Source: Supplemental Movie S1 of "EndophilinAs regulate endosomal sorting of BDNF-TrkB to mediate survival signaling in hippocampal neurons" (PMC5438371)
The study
The authors ask whether EndophilinAs, proteins with a membrane-bending BAR domain and an SH3 domain, known from endocytosis at the plasma membrane, also have a role at endosomes after the growth factor BDNF activates its receptor TrkB. They use cultured neurons and mouse embryonic fibroblasts (MEFs).

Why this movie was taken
It is the no-BDNF condition of a pair filmed with and without BDNF. MEFs from EndophilinA1/A2/A3 triple knockout mice were co-transfected with EndophilinA2-GFP (green) and Rab7-RFP (red, marks late endosomes). By the methods, control cells got PBS with 0.1% albumin for 30 min before imaging. Live TIRF microscopy, 100x objective, so mainly signal close to the coverslip is seen. Single merged panel, 75 frames, no printed clock or scale bar. The movie legend gives 5 s per frame; the methods say 10 s intervals over 5 min, so timing is uncertain.

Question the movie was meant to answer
Without added BDNF, how are the green and red signals distributed, do they overlap, and do they move, together or separately?

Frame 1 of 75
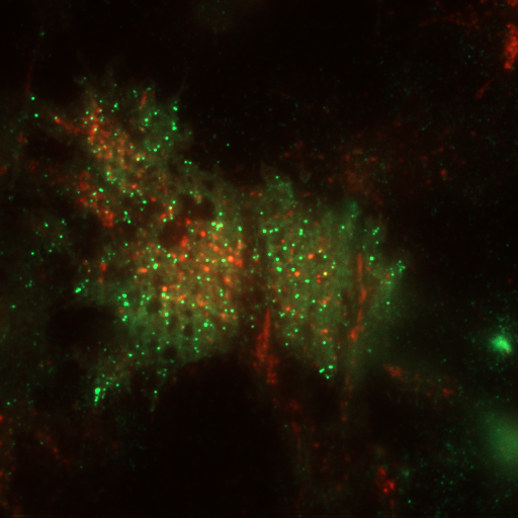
EndophilinA2 appears to be divided between a diffuse pool and many small membrane-associated assemblies, largely apart from the late endosomes. Because these fibroblasts lack all three native EndophilinAs, EndophilinA2-GFP is their only source of the family, probably at above-normal levels. In other cells, its BAR domain binds and bends membrane while its SH3 domain recruits dynamin and synaptojanin, helping endocytic necks constrict and vesicles shed their coats. Rab7 marks the later stage, where cargo such as activated receptors is sorted toward lysosomes. The experiment asks whether EndophilinA also works there, and this cell received no BDNF, so it sets the baseline.

EndophilinA2 forms compact puncta across the adherent footprint and out to its edges, as expected of endocytic sites or small vesicles near the membrane, over a haze that is probably cytosolic protein. Rab7 compartments are often larger and cluster more toward the cell interior; its elongated streaks may be endosomes crowded into thin processes or neighbouring cells. Most puncta carry one marker, though some touch or overlap. At this resolution, overlap could be chance crowding, and a single frame cannot show whether the two move together. The dark strip could separate two cells or be membrane lifted from the coverslip.

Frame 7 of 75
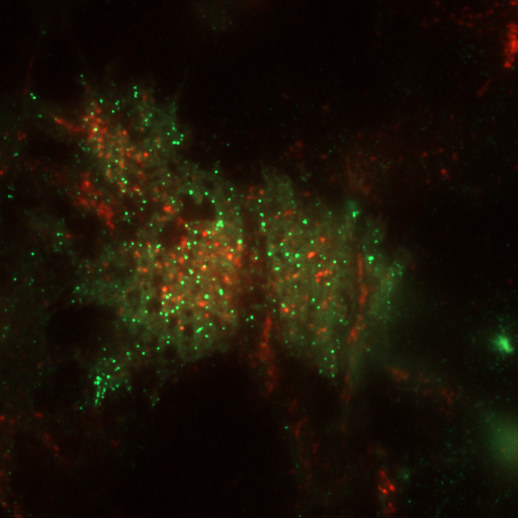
EndophilinA2 puncta are being replaced faster than the Rab7 compartments beneath and between them, though the difference is moderate. Over these six intervals (about 30–60 s), about a third of the EndophilinA2 puncta can still be followed at the end, against more than half of the Rab7 compartments. The puncta mostly appear and vanish in place while the cell's footprint stays much the same. This fits brief assembly on membrane and return to the cytosol, as at endocytic sites shortly before scission. In resting cells, endophilin also forms plasma-membrane clusters that abort within 5–15 s and blink without moving sideways (PMC7319585, PMC8065113). Vesicles entering and leaving the thin illuminated layer would look similar. Some sites last longer, including the cluster beside the dark gap in the cell interior and the group at the lower-left protrusion.

Many larger Rab7 endosomes remain recognisable with only small shifts, and the elongated streaks barely move. In the right-hand part of the footprint, an initially overlapping EndophilinA2 spot is lost while Rab7 signal remains nearby. At the lower edge of the dark gap, another EndophilinA2 spot builds up over a Rab7 compartment and is still there. Brief contact or chance projection could explain both, and no pair clearly travels together.

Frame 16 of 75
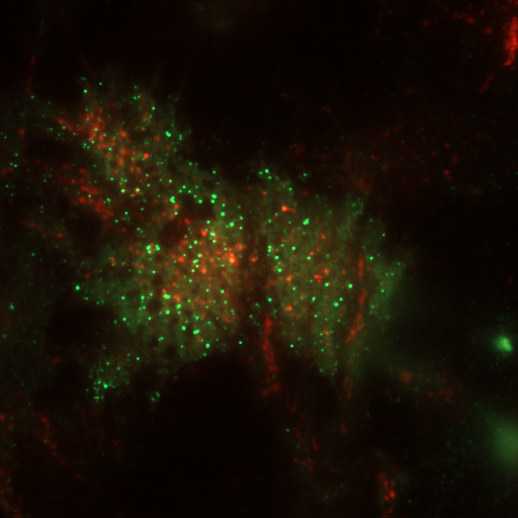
EndophilinA2 keeps exchanging between cytosol and short-lived membrane assemblies without BDNF. Over nine more intervals (about 45–90 s), most puncta turn over while the footprint holds. Lifetimes differ, though: the cluster beside the dark gap persists at first and then breaks up, a new group forms in the left interior and remains, and one spot in the right half stays in place almost throughout. Longer-lived spots could be stalled endocytic sites, repeated assembly at one hotspot, or overexpressed protein held on membrane.

Rab7 endosomes prove less static than the last interval suggested. One large compartment in the right half fades away, another nearby brightens, and signal gathers beside the dark strip. Transport along microtubules, clustering, or movement in depth could each explain this. The EndophilinA2 spot over Rab7 at the gap's lower edge lasts about nine frames in all (roughly 40–80 s), then vanishes between two frames and leaves Rab7 behind. A second spot overlaps Rab7 at the strip's left margin for a few frames and is lost too. Neither moves with its endosome, so sustained joint movement remains unsupported.

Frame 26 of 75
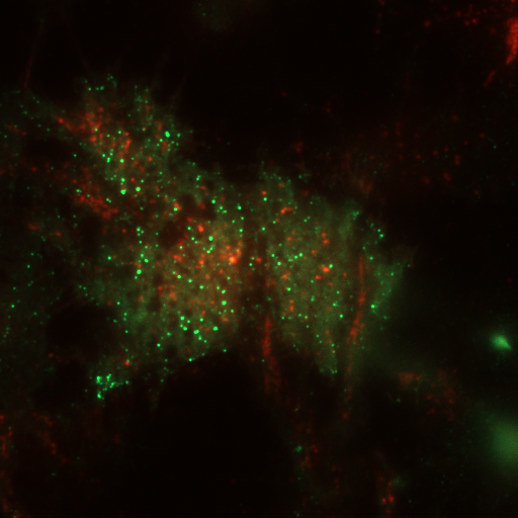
Without BDNF, EndophilinA2 assembly is shifting from place to place within a stable footprint. Over ten more intervals (about 50–100 s), the row of puncta above the dark gap thins out, and the left-interior group breaks up into a looser column. Assemblies at the lower-left protrusion grow brighter instead. This suggests hotspots where membrane or lipid conditions favour repeated recruitment, though a local change in adhesion to the coverslip could also bring more sites into the illuminated layer. A few bright sites in the lower interior and upper lobe last throughout, which is long for a typical scission burst, so some may be overexpressed protein held on membrane.

The Rab7 cluster beside the dark strip stays put while a bright EndophilinA2 spot coincides with its edge for about three frames, then fades to a dim trace on the endosome. The endosomes neither leave with the bright spot nor visibly change, so this looks like passing contact or chance overlap in projection. The remaining trace leaves room for weak recruitment.

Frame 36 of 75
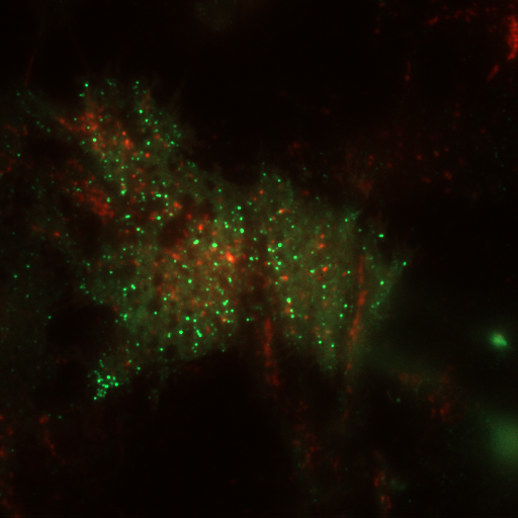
EndophilinA2 keeps assembling and dispersing without BDNF, and most hotspots are temporary. Over ten more intervals (about 50–100 s), the loose column in the left interior largely disperses, and the brightest site near the inner edge of the upper lobe is lost after lasting more than a hundred seconds. Another upper-lobe site, nearer the dark gap, persists in place. New puncta gather along the right margin of the dark strip, and a pair appears below the dark gap and lasts several frames. The lower-left protrusion remains enriched, but its puncta rearrange. The region therefore outlasts its individual assemblies, which favours repeated local recruitment over a single stable aggregate, though vesicles shifting in depth could contribute.

The brightest Rab7 endosome left of the strip shifts by less than a punctum's width while its neighbours dim and nearby EndophilinA2 puncta turn over. The dim EndophilinA2 trace stays on it and shifts with it. That makes it the best candidate so far for joint movement, but the signal is too weak and the shift too small to be sure. In the upper right half, an elongated Rab7 compartment dims and ends up overlapping some EndophilinA2 signal. As the interval closes, EndophilinA2 also begins to appear over a faint Rab7 patch in the lower interior.

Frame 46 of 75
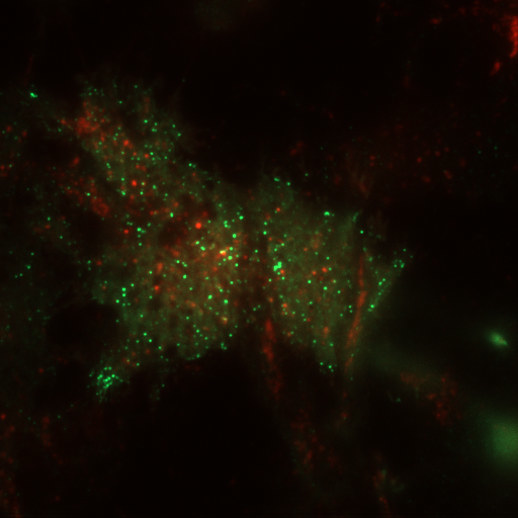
A late endosome shifts onto a fixed EndophilinA2 site, without BDNF. At the start of these ten intervals (about 50–100 s), an EndophilinA2 spot appears just beyond the bright Rab7 compartment left of the dark strip and then stays in place. The compartment stretches toward it and its peak moves by about two punctum widths, so the two overlap closely by the end. This is not joint travel, because only the endosome moves. Rab7 compartments in this part of the interior creep together toward the dark gap while EndophilinA2 puncta around them stay put, which fits puncta anchored at the plasma membrane over endosomes lying deeper. The overlap could then be crossing in projection, though contact or low basal recruitment remains possible. The large EndophilinA2 spot beside it is lost by the end.

A second EndophilinA2 site, over the faint Rab7 patch in the lower interior, lasts through the whole interval, apart from a dip at its end, without moving. Elsewhere a Rab7 endosome at the edge of the dark gap becomes brighter and more compact without an obvious EndophilinA2 spot, perhaps by clustering, fusion or approach to the coverslip. EndophilinA2 assemblies thin at the upper-lobe tip, gather beside the strip's right margin and along the far right edge, and persist in the lower-left protrusion, extending the pattern of shifting hotspots.

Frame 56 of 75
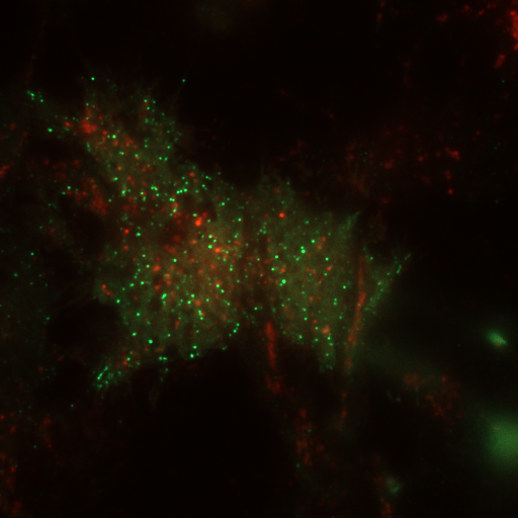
Both lasting contacts between EndophilinA2 and late endosomes end, in different ways. At the left margin of the dark strip, the overlap holds for about two more frames, then EndophilinA2 and Rab7 signals dim there together. A Rab7 compartment then brightens beside the site, while EndophilinA2 weakly persists and flares again at its edge before vanishing. Movement of the endosome off the site, its division, or a change in depth could each explain this. In the lower interior, EndophilinA2 disappears near the end after about eighteen intervals (90–180 s) over the same Rab7 patch, which remains. This is the longest clear contact so far, and neither partner travelled. The bright Rab7 endosome at the edge of the dark gap also briefly overlaps EndophilinA2, then loses it. Weak recruitment without BDNF is possible, but crowding in projection would look similar.

About midway through these ten intervals (about 50–100 s), a row of puncta re-forms above the dark gap, where an earlier row had thinned, and remains. This return supports repeated recruitment at favourable membrane. Meanwhile, the cluster beside the strip's right margin disperses, and the lower-left protrusion draws back slightly as its assemblies dim. At the left margin of the cell, a faint Rab7 endosome brightens and then elongates without an obvious EndophilinA2 spot, probably through transport or stretching along microtubules.

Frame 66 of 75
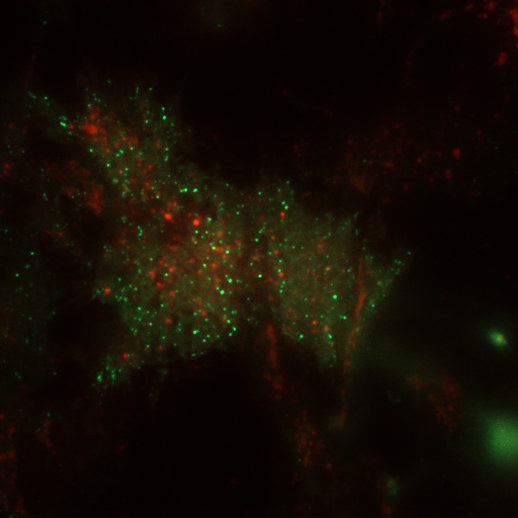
Without BDNF, a late endosome gathers or arrives beside the dark gap while EndophilinA2 makes only a brief possible contact. Early in these ten intervals (about 50–100 s), Rab7 signal left of the bright endosome at the gap's edge grows into a second compact compartment that remains to the end. An EndophilinA2 signal seems to overlap it as it brightens but is not retained, so any recruitment there would be transient. Fusion, transport or approach to the coverslip could explain the Rab7 gain, and a passing punctum the overlap.

EndophilinA2 hotspots keep relocating. The row above the gap contracts to a short cluster, bright sites inside the right half thin out, and a column forms again along the strip's right margin, near where an earlier cluster dispersed. Within that column a Rab7 endosome brightens and then dims while neighbouring puncta stay mostly distinct from it. This again favours separate dynamics, with no pair clearly moving together.

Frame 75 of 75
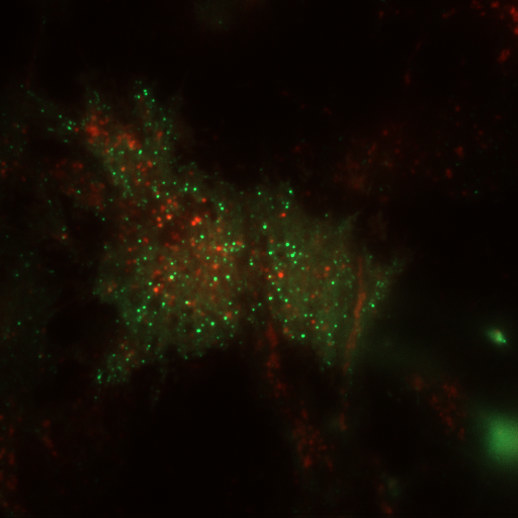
Late endosomes near the dark gap reorganise without BDNF, and no EndophilinA2 punctum clearly accompanies them. Over these nine intervals (about 45–90 s), a small Rab7 compartment lying between the two bright ones connects to the one at the gap's edge as a short tail. The tail draws in, and the bright compartment becomes two- or three-lobed. This order favours docking or fusion of a neighbour over fission, though clustering of separate endosomes could look the same. The compartment to the left shrinks among several smaller Rab7 spots. An EndophilinA2 punctum overlaps it for about two frames on the way but is not retained, so any contribution would be brief.

EndophilinA2 instead builds a new cluster just right of the strip, another temporary hotspot. The Rab7 endosome below it brightens early and stays nearly in place, mostly distinct from the puncta. In the left interior, one EndophilinA2 spot overlaps Rab7 through the last few frames, but it does not visibly move.

Across this baseline movie, the markers occupy separate compartments: only about 3% of EndophilinA2 puncta coincide with Rab7, close to what crowding alone would give. EndophilinA2 mostly blinks in place, Rab7 endosomes usually persist longer and shift more, and overlaps never become clear joint travel. Weak basal recruitment remains possible.

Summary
EndophilinA2 cycles between a diffuse, probably cytosolic pool and small membrane assemblies, while Rab7 late endosomes form a separate, somewhat longer-lived population. In other cells, endophilin assists scission and uncoating at a fraction of clathrin-coated vesicles. It also forms plasma-membrane clusters that abort within 5–15 s when no receptor is activated (PMC7319585). The puncta here could be either, or small vesicles; their identity was not tested.

The movie spans about 370 s at 5 s per frame, or 740 s at 10 s. Over the first 30–60 s, about a third of EndophilinA2 puncta and more than half of Rab7 compartments could still be followed. Puncta mostly stayed in place while they lasted; Rab7 compartments in the left interior crept toward the dark gap beneath them. Assemblies shifted between hotspots: a row above the gap at 75–150 s thinned by 125–250 s and re-formed by 275–550 s. The longest clear contact, in the lower interior, began at about 170–340 s and lasted about 90–180 s; EndophilinA2 then left and Rab7 remained. Another formed when a Rab7 endosome shifted onto a fixed EndophilinA2 spot beside the strip. The footprint shrank slightly late on, partly as the lower-left protrusion drew back. Both markers dimmed gradually, probably by bleaching.

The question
Without added BDNF, EndophilinA2 and Rab7 are mostly separate. EndophilinA2 puncta spread across the footprint and its edges, whereas Rab7 compartments lie more in the interior (frames 1, 36, 75). About 3% of EndophilinA2 puncta coincide with Rab7, close to the chance level, and overlaps last no longer than chance predicts. EndophilinA2 puncta appear and vanish in place, Rab7 endosomes shift or reorganise, and no pair clearly travels together. A dim EndophilinA2 trace on one endosome (about frames 26–37) is the only weak candidate.

The movie answers the question for this cell: separate and not moving together. Weak or very brief recruitment could still be missed. In the partner movie with BDNF, the same measures find about half of the EndophilinA2 puncta on Rab7 and many pairs moving together, so the near absence here is not a failure to detect them. One cell per condition cannot show how general the difference is. In another no-BDNF movie, with Lamp1 as the marker, overlap is well above chance, which could reflect marker, expression level or signal crosstalk.

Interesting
1. EndophilinA2 returns to the same places. The row above the gap re-forms (frames 16, 56), and about a quarter of lost puncta are followed by a new one at the same spot within twelve frames, against 8% by chance. Favourable lipids, tension or adhesion could bias recruitment. The recurrence is moderately certain, because flicker of one persistent site would count too; the cause is unknown. Faster TIRF with clathrin, phosphoinositide and adhesion markers, plus interference reflection, could test this.

2. A few EndophilinA2 spots last far longer than a scission burst or an aborted cluster; one in the upper lobe persists for more than 50 frames. They could be stalled sites, repeated assembly or overexpressed protein held on membrane. The persistence is fairly certain, the cause is not. Endogenous tagging, dynamin co-imaging and SH3 or BAR mutants would help.

3. Rab7 endosomes gather beside the gap, and a small neighbour joins one of them to make it lobed (frames 66–75) without lasting EndophilinA2. Docking or fusion may proceed independently of it. Confidence is low: depth movement or weak EndophilinA2 could mislead. Volumetric imaging with microtubule and membrane labels, comparing untransfected knockout with wild-type cells, would test this.

